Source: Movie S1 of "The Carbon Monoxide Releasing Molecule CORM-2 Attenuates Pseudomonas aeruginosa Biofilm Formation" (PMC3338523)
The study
The authors test how CORM-2, a ruthenium compound that releases carbon monoxide and is dissolved in DMSO, affects the bacterium Pseudomonas aeruginosa growing on surfaces, including plastic, glass and human airway cells.

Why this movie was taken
It is the vehicle control (DMSO only, no CORM-2) for the airway-cell experiment. Human bronchial epithelial cells (line 16HBE14o-) were grown for 5-7 days on coated glass-bottom dishes, then inoculated with P. aeruginosa strain PAO1 carrying GFP, at a stated ratio of 1:3. After 40 min, unattached bacteria were rinsed off, and fresh M9 medium with glucose, L-glutamine and L-arginine was added along with DMSO. Single panel: grey is differential interference contrast, used to assess the epithelium; green is GFP from the bacteria. 20x objective, one image every 10 min. The printed clock, apparently hours:minutes, runs from 00:00 to 07:00, although the methods say 6 hours. No scale bar is visible in the frames seen.

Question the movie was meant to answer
With vehicle alone, what happens over time to the bacteria and to the epithelial cells?

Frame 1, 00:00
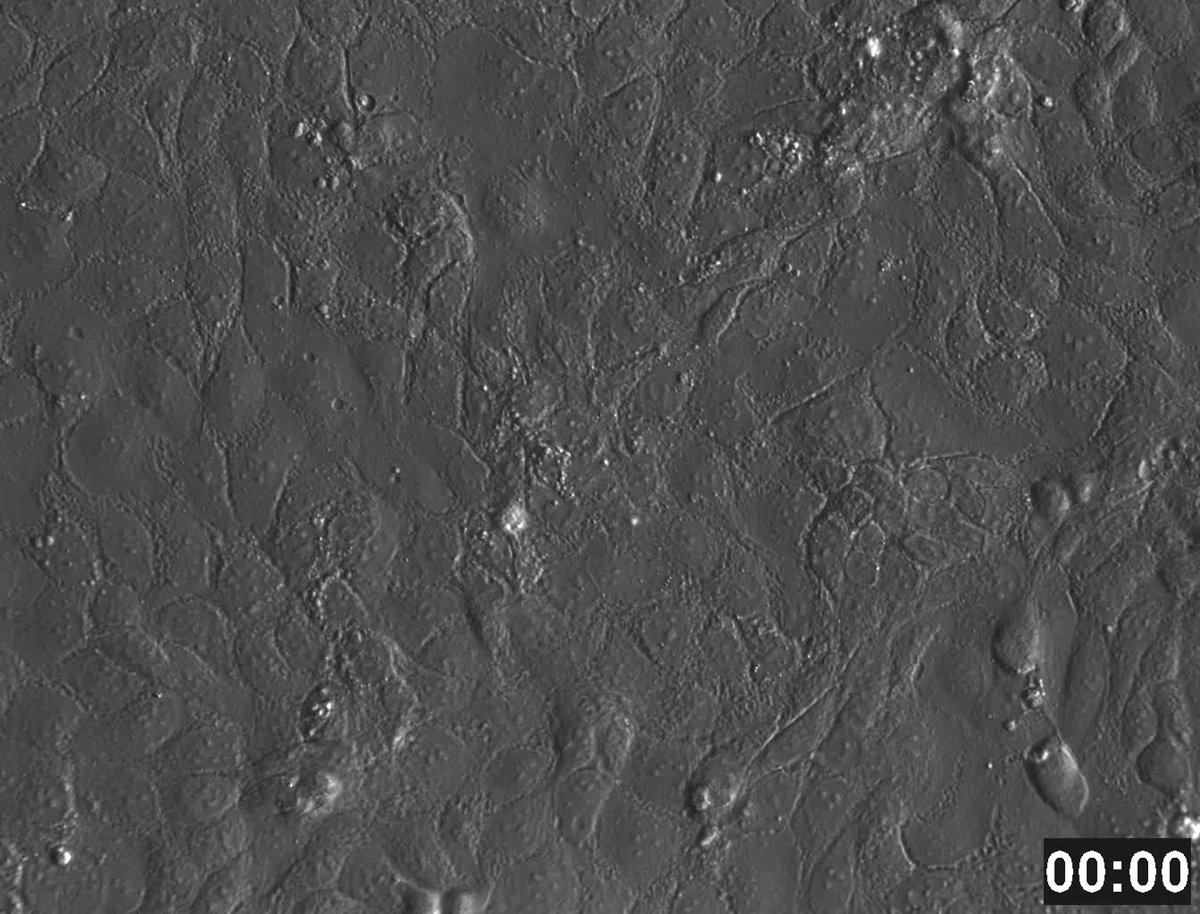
The human bronchial cells form a near-continuous living sheet, and the infection has barely begun. 16HBE14o- cells are known to seal to their neighbours with tight and adherens junctions, which hide the basolateral surfaces where P. aeruginosa generally binds and injures cells more readily. In other work, PAO1 attaches with flagella and type IV pili, injects type III toxins such as ExoS and ExoT that disrupt the host actin cytoskeleton, and multiplies into clusters that can mature into biofilm. Glucose, glutamine and arginine can feed both partners, so with DMSO alone this run tests how far bacterial growth goes, and how long the epithelium holds, when no CO-releasing compound intervenes.

At present most host cells look healthy: they lie flat and spread, with traceable borders, smooth nuclei containing nucleoli, and granular, organelle-rich cytoplasm around them. A smooth, raised cell by the open area could be either entering division or dying, whereas the piled-up cells and bright granular clumps elsewhere are probably dying or shed, already present at the start and so a baseline for later damage. Bacterial GFP is almost absent, with at most a pinpoint or two over the sheet. Probably few bacteria remained attached after the rinse, although single dim or out-of-focus rods could escape detection at 20x.

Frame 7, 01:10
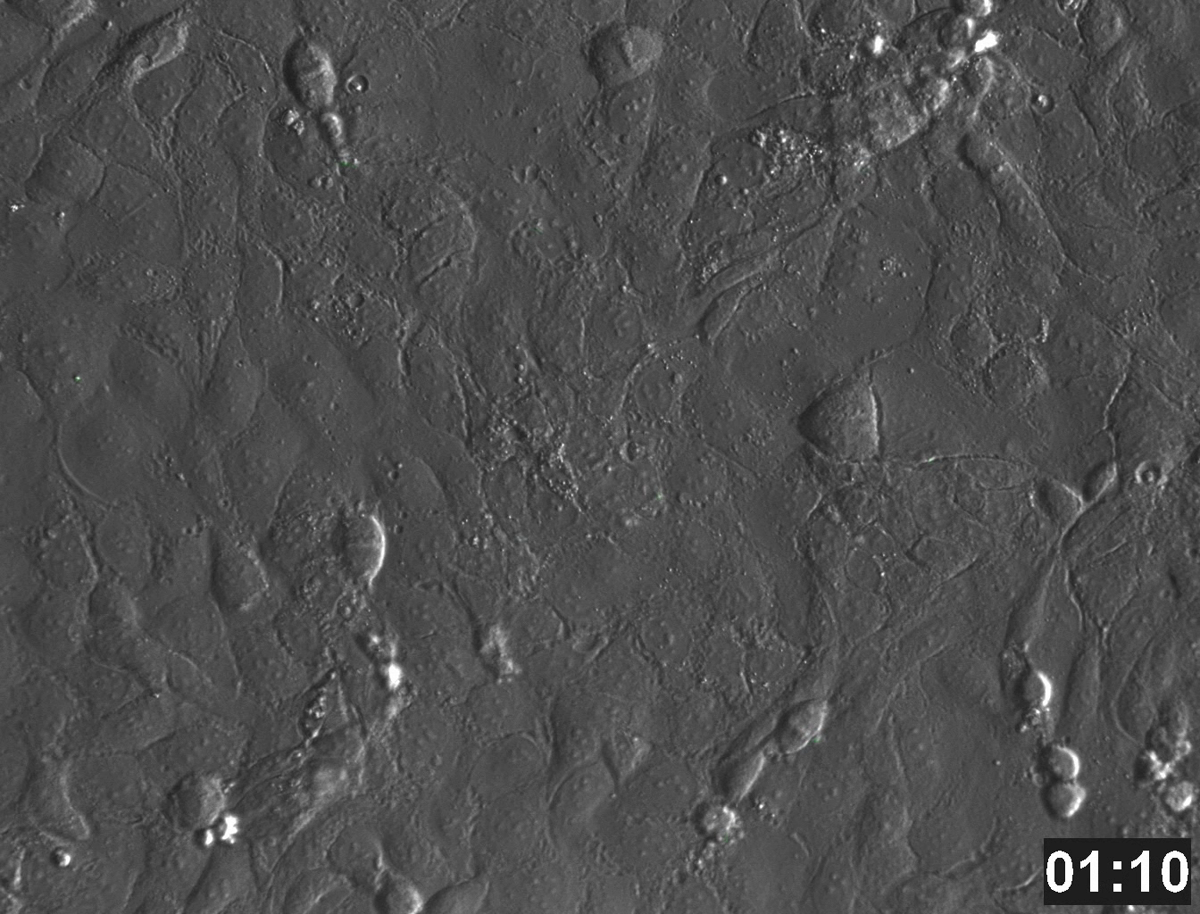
The epithelium is still dividing, with only a few cells injured, while most of the sheet stays flat and joined. The raised cell by the open area pinches at its waist by 00:22 and becomes two similar round bodies by 00:32, as in cytokinesis, although neither has respread. Cells near the top, at the upper left and left of centre also rise and round; by 01:10 those near the top and left of centre carry a midline band, probably chromosomes lined up at metaphase. Division matters to the infection because it briefly opens tight junctions and exposes basolateral membrane that P. aeruginosa can use (PMC10062669).

Injury starts cell by cell. At the right edge, one cell has broken into bleb-like lobes by 01:10, probably dying. The angular cell above the small-cell cluster thickens from about 00:40 and gains a steep edge, but shows no clear band, so it may be injured or preparing to divide.

PAO1 remains sparse, with about seven GFP points, some beside rounded cells; the upper-left one has held its place since 00:12 and roughly doubled in area. Injected toxins could collapse actin in some hosts before bacteria become numerous, but contact alone does not prove this. The switch to M9, typically low in calcium that cadherins need, or DMSO could also loosen cells.

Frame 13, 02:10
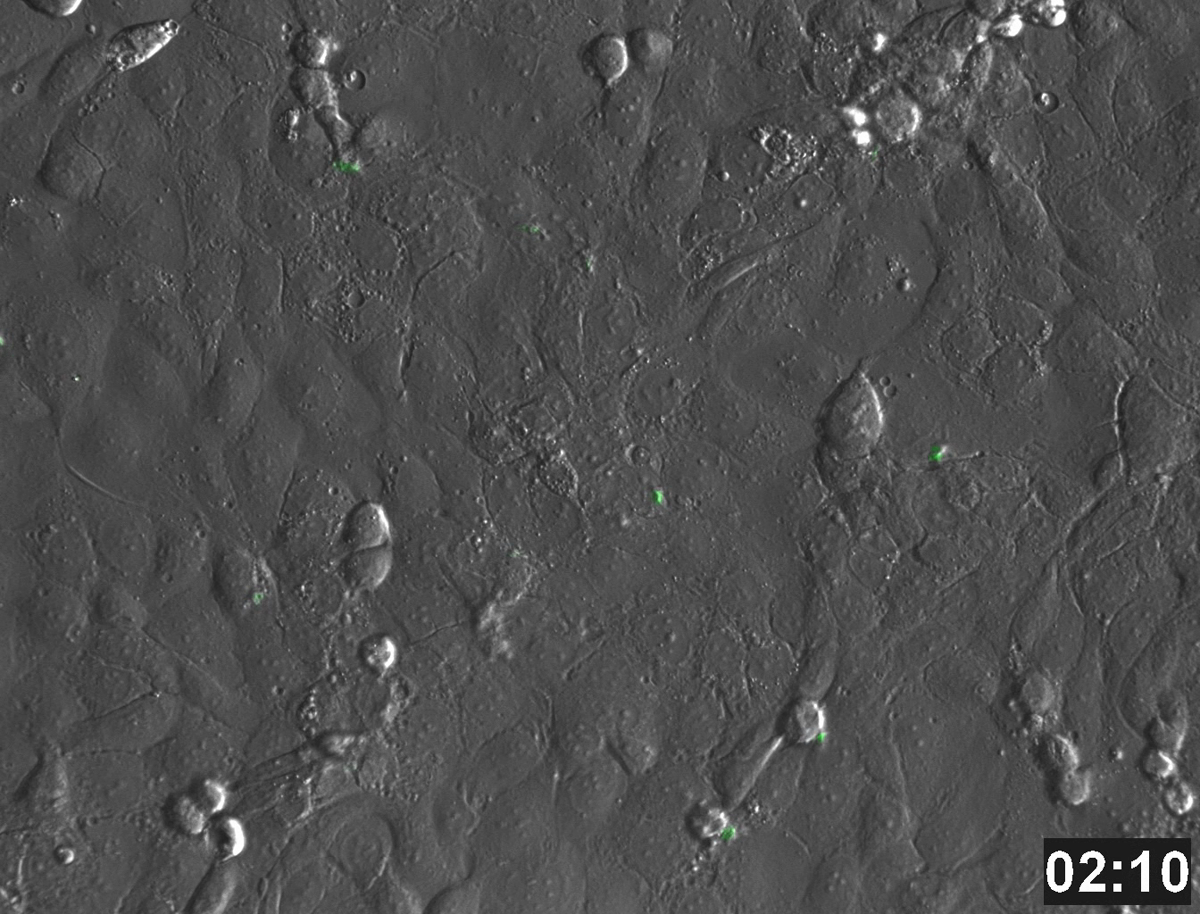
The epithelium is still proliferating while attached PAO1 begins to form microcolonies. At least four host cells divide. The rounded cell left of centre, with its metaphase-like band, elongates by 01:40 and is cleaved in two by 01:50. Cells near the top, at the upper left and in the lower-left cluster become pairs by about 02:00, with surface blebs around cleavage in the first two, as cortical tension drives rounding and constriction. The upper-left cell divides close to a growing colony, so bacteria nearby do not necessarily block cytokinesis.

Nearly all the GFP points present at 01:10 keep their sites and spread about three- to eightfold in visible area, partly because they are rising past the detection limit. They include the sheet centre, the border beside the angular cell and the two rounded cells at the lower centre. Growth in place suggests attached bacteria are dividing, although fresh arrivals could contribute. The angular cell keeps contracting without a clear cleavage, so injury and stalled mitosis both remain possible. Most of the sheet stays flat and joined, arguing against general DMSO or medium toxicity so far.

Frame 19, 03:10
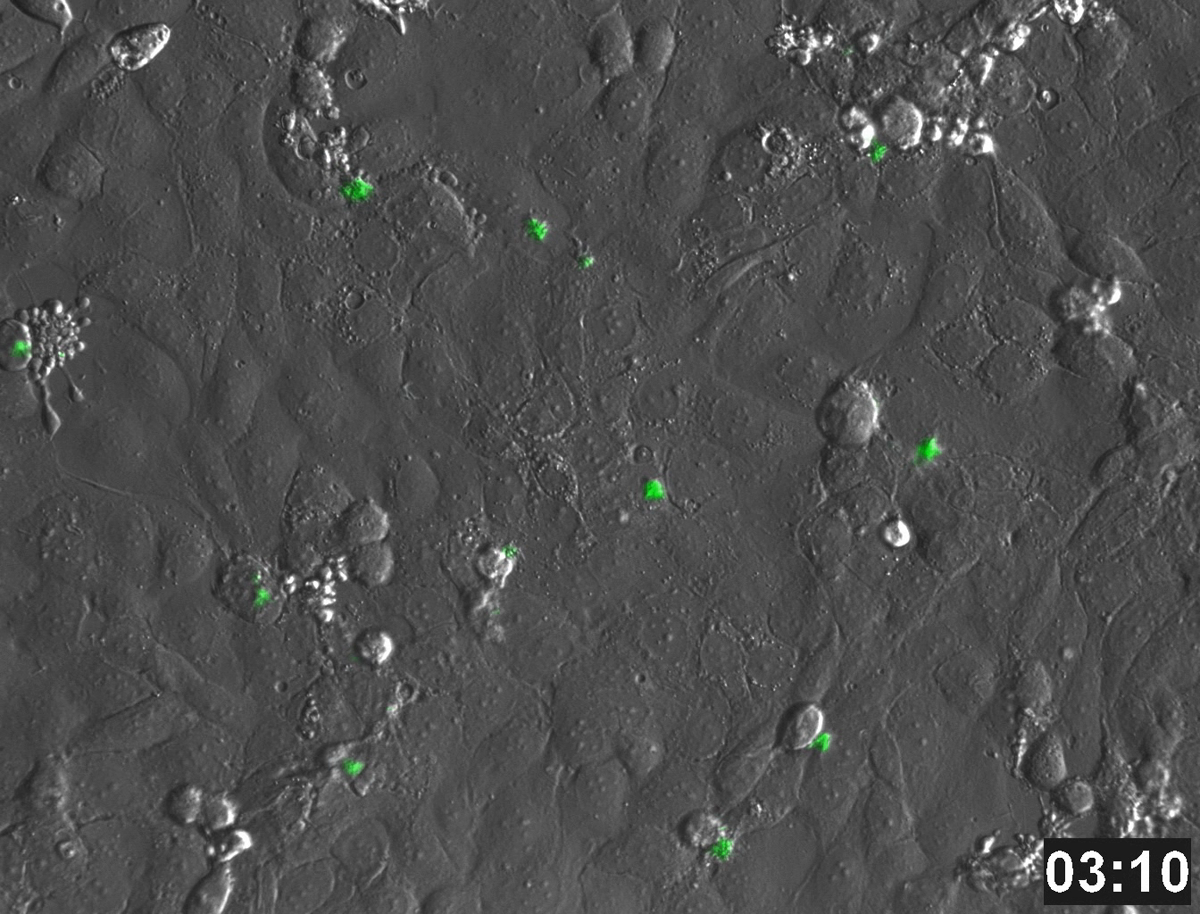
PAO1 is now multiplying at fixed sites, and host death is accelerating. Nearly every GFP patch grows and brightens frame by frame without moving far, widening about two- to threefold, which strengthens the case for microcolonies built by dividing attached bacteria. Additional foci become visible from about 02:20, one on the flank of the angular cell, probably single rods grown past the detection limit.

Several epithelial cells die abruptly. The cell at the left edge, carrying a colony, becomes granular at 02:50, throws out radial blebs by 03:00 and shrinks into a rounded body with beaded protrusions by 03:10. This resembles apoptosis, in which caspase-activated ROCK drives actomyosin contraction; ExoS could be the trigger. Another cell blebs by 02:50 in the lower-left cluster, beside a colony-bearing neighbour. Yet a cell at the lower right blebs by 03:00 and shrivels by 03:10 with no detectable GFP, while cells around the central colony stay flat. Death is therefore not simply tied to visible colonies; secreted factors, undetected rods or medium stress could contribute.

At the right, a cell rounds up from 02:40 but stays whole; the fragmented body above it at 03:10 is probably debris that has drifted in. The divided pair near the top respreads only partly, and the angular cell rounds without cleaving. The surrounding sheet still largely holds.

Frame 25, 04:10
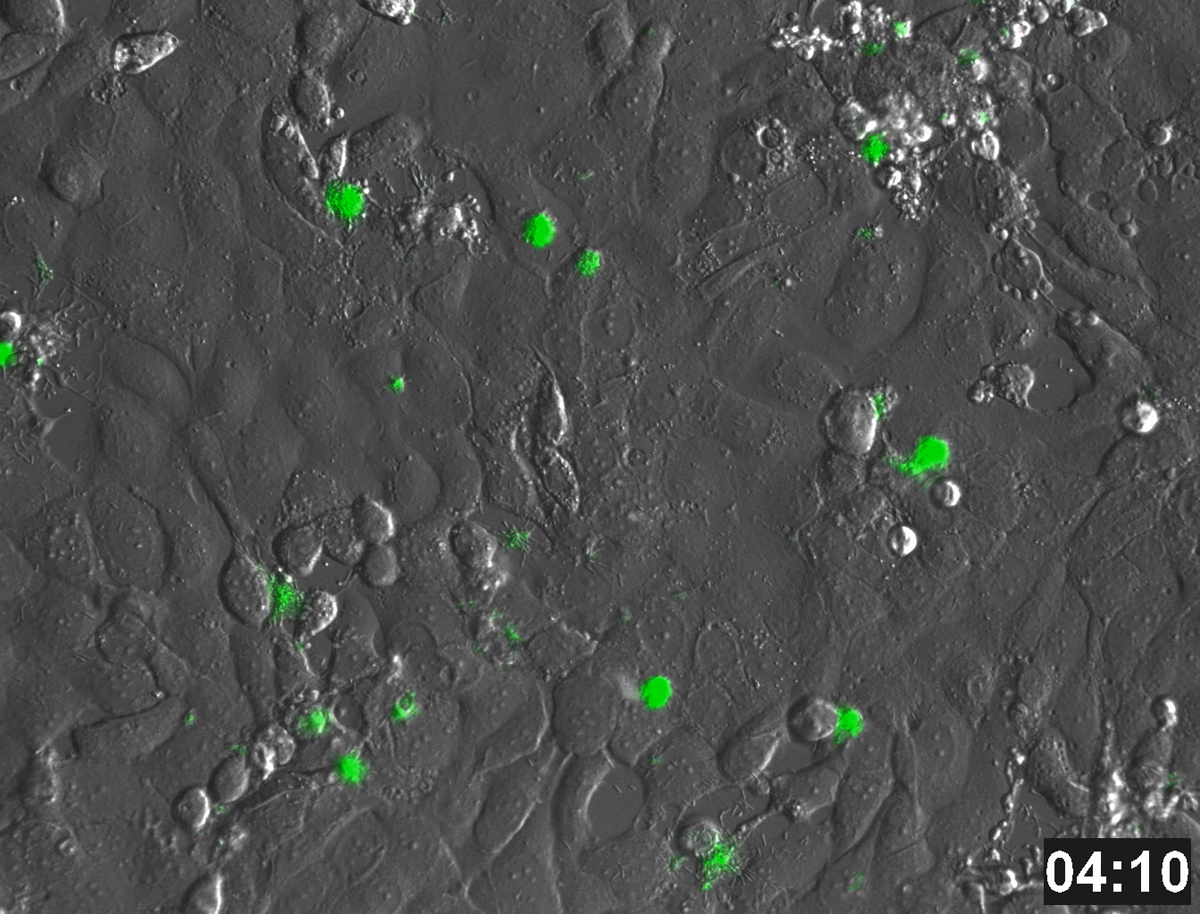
PAO1 is moving from local growth to spread, and the epithelium is starting to come apart. Most colonies enlarge at their sites, roughly tripling in area over the hour, as expected from dividing rods held together. Dispersal has also begun: single rods, mostly too dim to register as GFP but visible in the DIC image, scatter over the bare ground around the dead left-edge cell from about 03:20 and thicken there by 04:10. New GFP foci emerge in the lower-left and upper-right damaged clusters, and loose satellites fringe the colony beside the large rounded cell. Rods may be leaving by twitching or swimming, or growing up from undetected founders.

The central colony is only loosely held: it vanishes from its site after 03:20 and a similar one appears well below at 03:30, probably detached and resettled. Loose attachment could explain why its neighbours stayed flat.

Beside the upper-left colony, an already blebbing host cell turns granular by 03:20 and collapses into clumps by 04:10. In the sheet centre, cells contract into thick spindles from 03:40 without an adjacent large colony, and rounded gaps open between retracting cells lower down by 04:10. The rounded cell at the right shows a midline band from 03:20 to 04:10 without cleaving, so it may be stalled in mitosis. Toxin-driven actin collapse, secreted proteases or weakened cadherin junctions could each contribute, though much of the sheet still holds.

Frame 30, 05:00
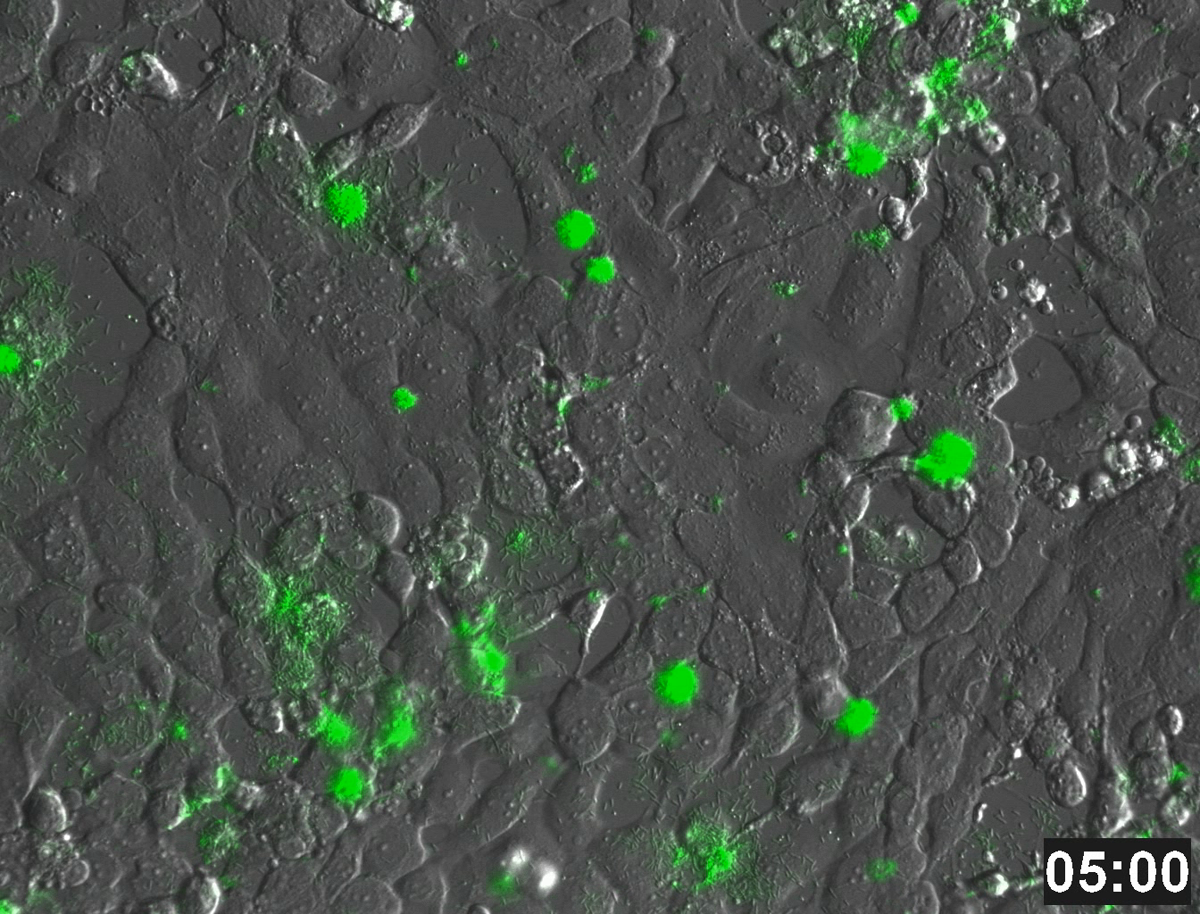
PAO1 now grows in two forms, and the looser one is advancing through the damaged epithelium. Over largely flat cells, several colonies stay compact and merely enlarge, probably held together by cell-cell adhesion or matrix. Where hosts have collapsed, rods disperse: the single bacteria already scattered around the left-edge colony thicken into a halo across exposed substrate that shows clearly in GFP by 04:40, and GFP spreads through the lower-left and upper-right dead-cell clusters. Debris and uncovered basolateral surfaces probably supply food and attachment sites; twitching or swimming would explain spread faster than division alone.

Injury and colonization probably reinforce each other. The upper of the two central spindle cells gains a small GFP focus at 04:20 while still largely whole; it breaks up from 04:30 and GFP strengthens along the remains. Contraction therefore came before visible bacteria, but breakdown did not, so either could be driving the other. In the lower-left cluster, a rounded cell beside a colony becomes speckled with GFP; rods may be inside it or coating it, and this view cannot distinguish these. Near its right side, another cell retracts at 04:20 into a tethered spindle, widening a gap. Much of the sheet remains attached, though increasingly contracted.

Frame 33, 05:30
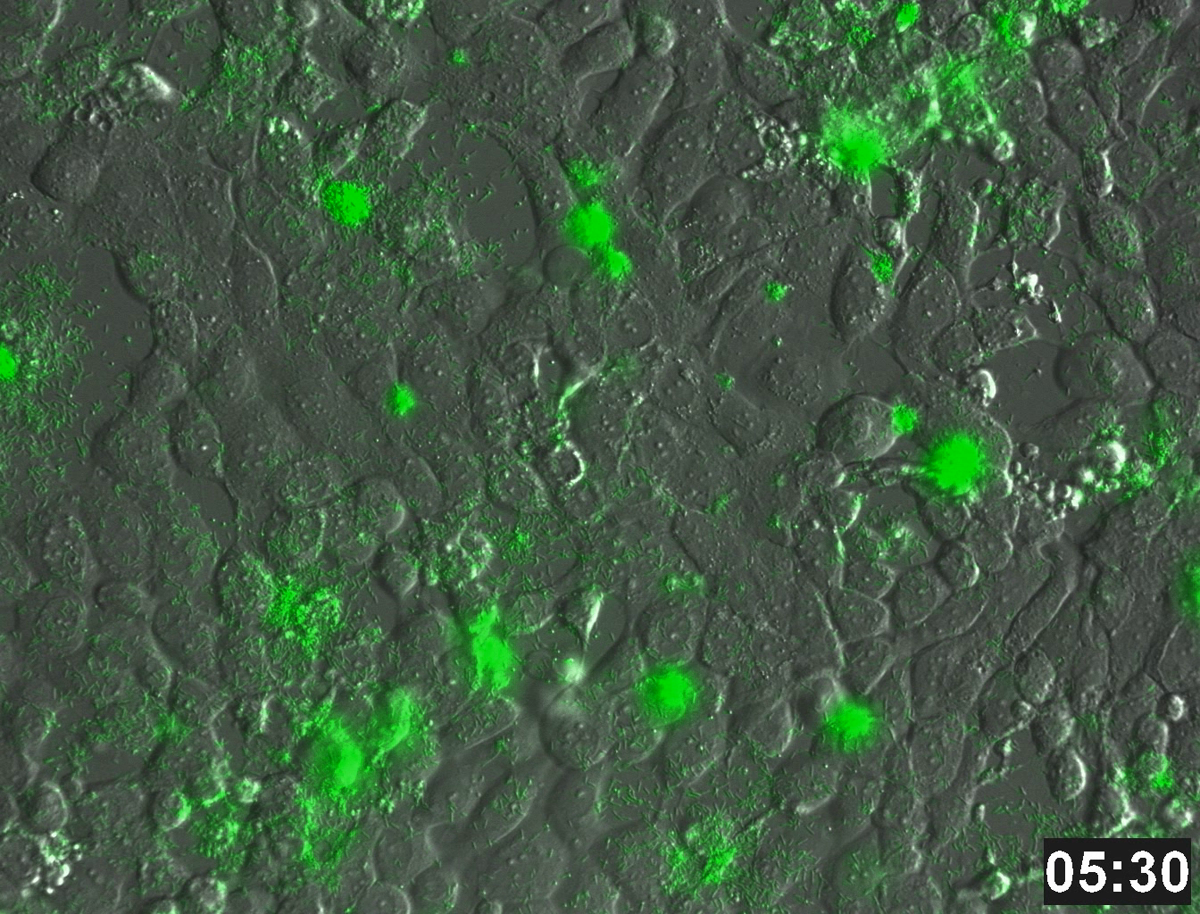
PAO1 is switching from local colonies to colonizing the whole sheet. Single rods, sparse over most still-attached cells at 05:00, increase steadily from 05:10 in both GFP and DIC, reaching the upper-left cells and much of the epithelium far from dense colonies. The area positive for GFP rises about threefold in 30 minutes, from about 4% to 13%. Division could supply part of this, and diffuse GFP rising past the display cut-off exaggerates it, but the many rods on cells that had carried few fit bacteria swimming or settling from a growing planktonic population. The rising diffuse GFP also fits out-of-focus swimmers. Compact colonies persist with rougher edges, so any shedding has not emptied them; in the lower-left cluster, separate foci merge by 05:10.

Host cells respond unevenly. Between the upper-right cluster and the large rounded cell, a flat cell contracts into a sharply outlined oval, its small colony shifting with it, as expected if cytoskeletal tension outlasts weakened adhesion. The rounded cell itself becomes broader and smoother, possibly swelling as its membrane fails; without a permeability dye, its viability is unknown.

